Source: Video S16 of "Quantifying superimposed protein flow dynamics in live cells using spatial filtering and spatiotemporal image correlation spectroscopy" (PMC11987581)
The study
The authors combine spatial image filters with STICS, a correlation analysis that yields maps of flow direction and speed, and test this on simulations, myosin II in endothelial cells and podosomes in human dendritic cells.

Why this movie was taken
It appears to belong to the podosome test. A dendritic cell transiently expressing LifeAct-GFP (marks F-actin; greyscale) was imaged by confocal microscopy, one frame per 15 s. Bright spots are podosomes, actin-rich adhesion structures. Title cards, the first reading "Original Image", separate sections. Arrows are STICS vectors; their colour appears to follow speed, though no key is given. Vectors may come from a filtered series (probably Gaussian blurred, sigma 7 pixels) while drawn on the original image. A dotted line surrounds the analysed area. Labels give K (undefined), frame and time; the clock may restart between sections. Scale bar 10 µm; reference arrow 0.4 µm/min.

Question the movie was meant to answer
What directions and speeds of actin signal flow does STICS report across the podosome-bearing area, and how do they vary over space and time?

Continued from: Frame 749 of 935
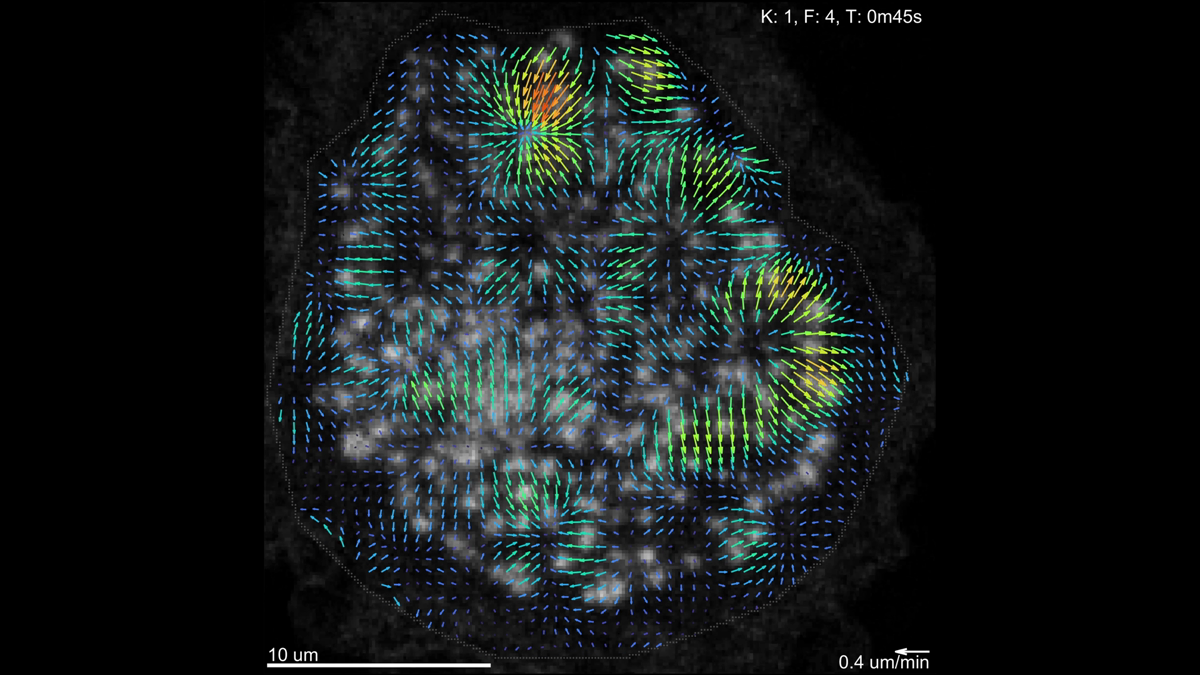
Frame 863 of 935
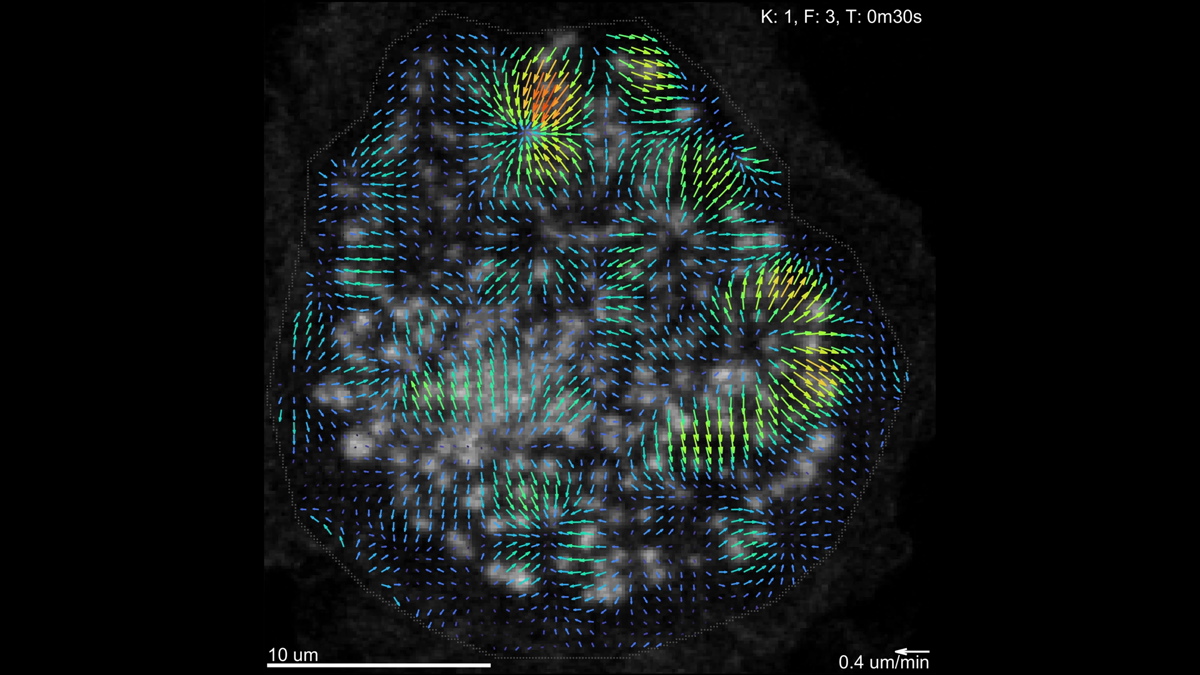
The cluster passes through no new cell time: the same 0-45 s replays under the same filtered map (K still 1), so flow persistence remains untested. The 30 s image does refine when F-actin is lost at the haze's marginal edge. F-actin fills this edge at time zero, has thinned along the coming slit by 15 s, and the slit is open by 30 s, earlier than I noted. A band of F-actin on its haze side is still bright then and dims by 45 s, so the loss may spread into the haze, the direction the vectors point. The retreat is uneven: only about 0.2-0.5 µm over the first 30 s along most of the slit, but more than 1 µm within 15 s beside it. That patchiness, and steps several times the reported speed, favour cores disassembling in place over actin sliding as a front.

A thin F-actin arc between the haze and the sparse end, clear at 30 s, has faded and fragmented by 45 s. It may be filaments linking podosomes or several dim cores in a row. It lies among short vectors, so the map hardly registers this rapid turnover.

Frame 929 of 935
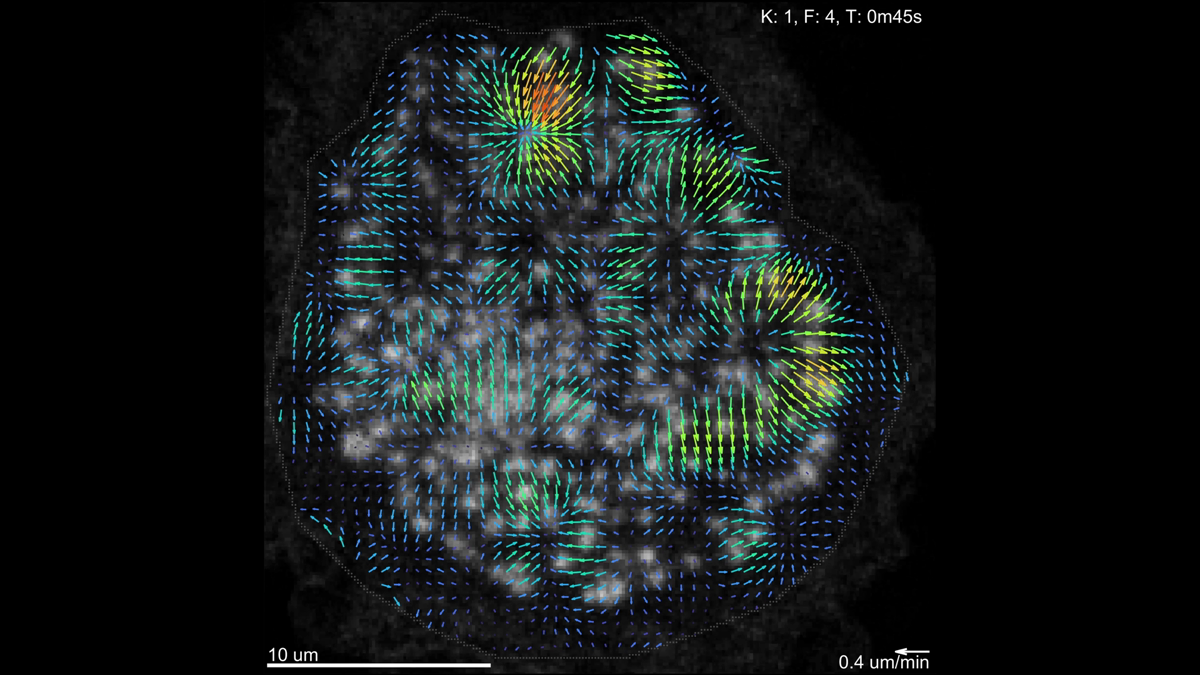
The podosome cluster closes on the same opening 45 s, still under one filtered map (K 1). From 30 to 45 s, a core on the haze's inner side brightens among vectors pointing away toward the cluster's middle, although focus could contribute there. In the marginal row beyond the core-poor pocket, one core strengthens where vectors are short, and a core in the loosening clump dims in place. Single cores thus fluctuate in ways the group-level map does not predict.

At the scale of several podosomes, however, the map mirrors the change in F-actin. The clump's gap and the slit beside the haze lie where vectors diverge, and the filled gap at the sparse end, now holding several cores, lies where the fastest ones converge. Transport from source to sink is still poorly supported, because F-actin around these sites is neither depleted nor piled up and the gains and losses are too large for such slow flow. Local core assembly and disassembly, probably staggered between podosomes, explains most visible change, with slow actomyosin-driven movement possible beneath it.

STICS thus reports a mosaic of actin signal flow, typically near 0.1 µm/min and at most about 0.3-0.4 µm/min, with opposing patches a few micrometres wide. Whether those patches persist cannot be answered from this window.

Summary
The dendritic cell adheres through one ventral podosome cluster, with roughly 200-280 LifeAct-GFP-marked F-actin cores about 1 µm apart. From other work, Arp2/3-driven polymerisation builds the cores and myosin IIA-bearing filaments link them (PMC6858452); neither is visible here. The movie covers only 0-45 s of cell time, replayed in several forms. The cluster's outline and mean signal persist while its cores remodel out of step. The marginal group at the later fan's origin dims by 15 s and opens into a gap by 30 s. The dense haze is still compact at 15 s; a slit crosses part of its marginal edge by 30 s, and it weakens and spreads by 45 s. Meanwhile a dark gap at the sparse end fills with new cores by 30-45 s, the strongest gain in the cluster. F-actin also rises between the haze and the nearest margin and in a flank group. These changes outpace 0.4 µm/min transport and leave their surroundings unaltered, so staggered local assembly and disassembly is the likelier cause, with slow actomyosin-driven drift possible beneath it.

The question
Partly answered. STICS reports a mosaic of patches a few micrometres wide (frames 207, 527, 607, 929), typically near 0.1 µm/min and at most about 0.4 µm/min unfiltered or 0.3 µm/min filtered. Vectors run through the haze toward the sparse end, oppositely into the core-poor pocket, and outward from the loosening marginal group; the fastest filtered vectors converge at the sparse end. Filtering keeps the main patches, and part of their width may come from the analysis window. Vectors diverge where F-actin is lost and converge where it is gained (filtered map, correlation about -0.7), while traceable cores hardly shift along them. This agrees with earlier work concluding that such flows arise from podosomes oscillating vertically (PMC6858452). Variation over time is not answered: each map stays fixed (K 1, probably one analysis window) over four time points. A companion movie labels these same images at 10 s rather than 15 s intervals; if that is right, all speeds would be 1.5 times higher.

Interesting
Convergence may mark where podosomes are about to assemble. The fastest sink is the most strongly filling gap, and the fan's origin the most strongly emptying group. In the companion movie of this cell, the same sink fades again within several further frames while the emptied group refills, as expected for a turnover wave; dendritic cell podosomes show such waves about 3 µm across (PMC10202956). Confidence is moderate, from one cell. Mapping successive windows with vinculin, with and without myosin inhibition, would test it.

Disassembly may spread between podosomes. The slit beside the haze opens by 30 s, and the band next to it dims by 45 s. Confidence is low, because the edge retreats unevenly and focus could change. Imaging every 1-2 s with a z-stack would test it.

Cores may divide or fuse. An elongated flank core resolves into two spots about 1.4 µm apart by 15 s, while an arc joins two marginal cores at the sparse end by 30 s. The shape changes are fairly clear, but their mechanism is not. Super-resolution imaging with photoactivatable actin could separate division or fusion from new assembly.

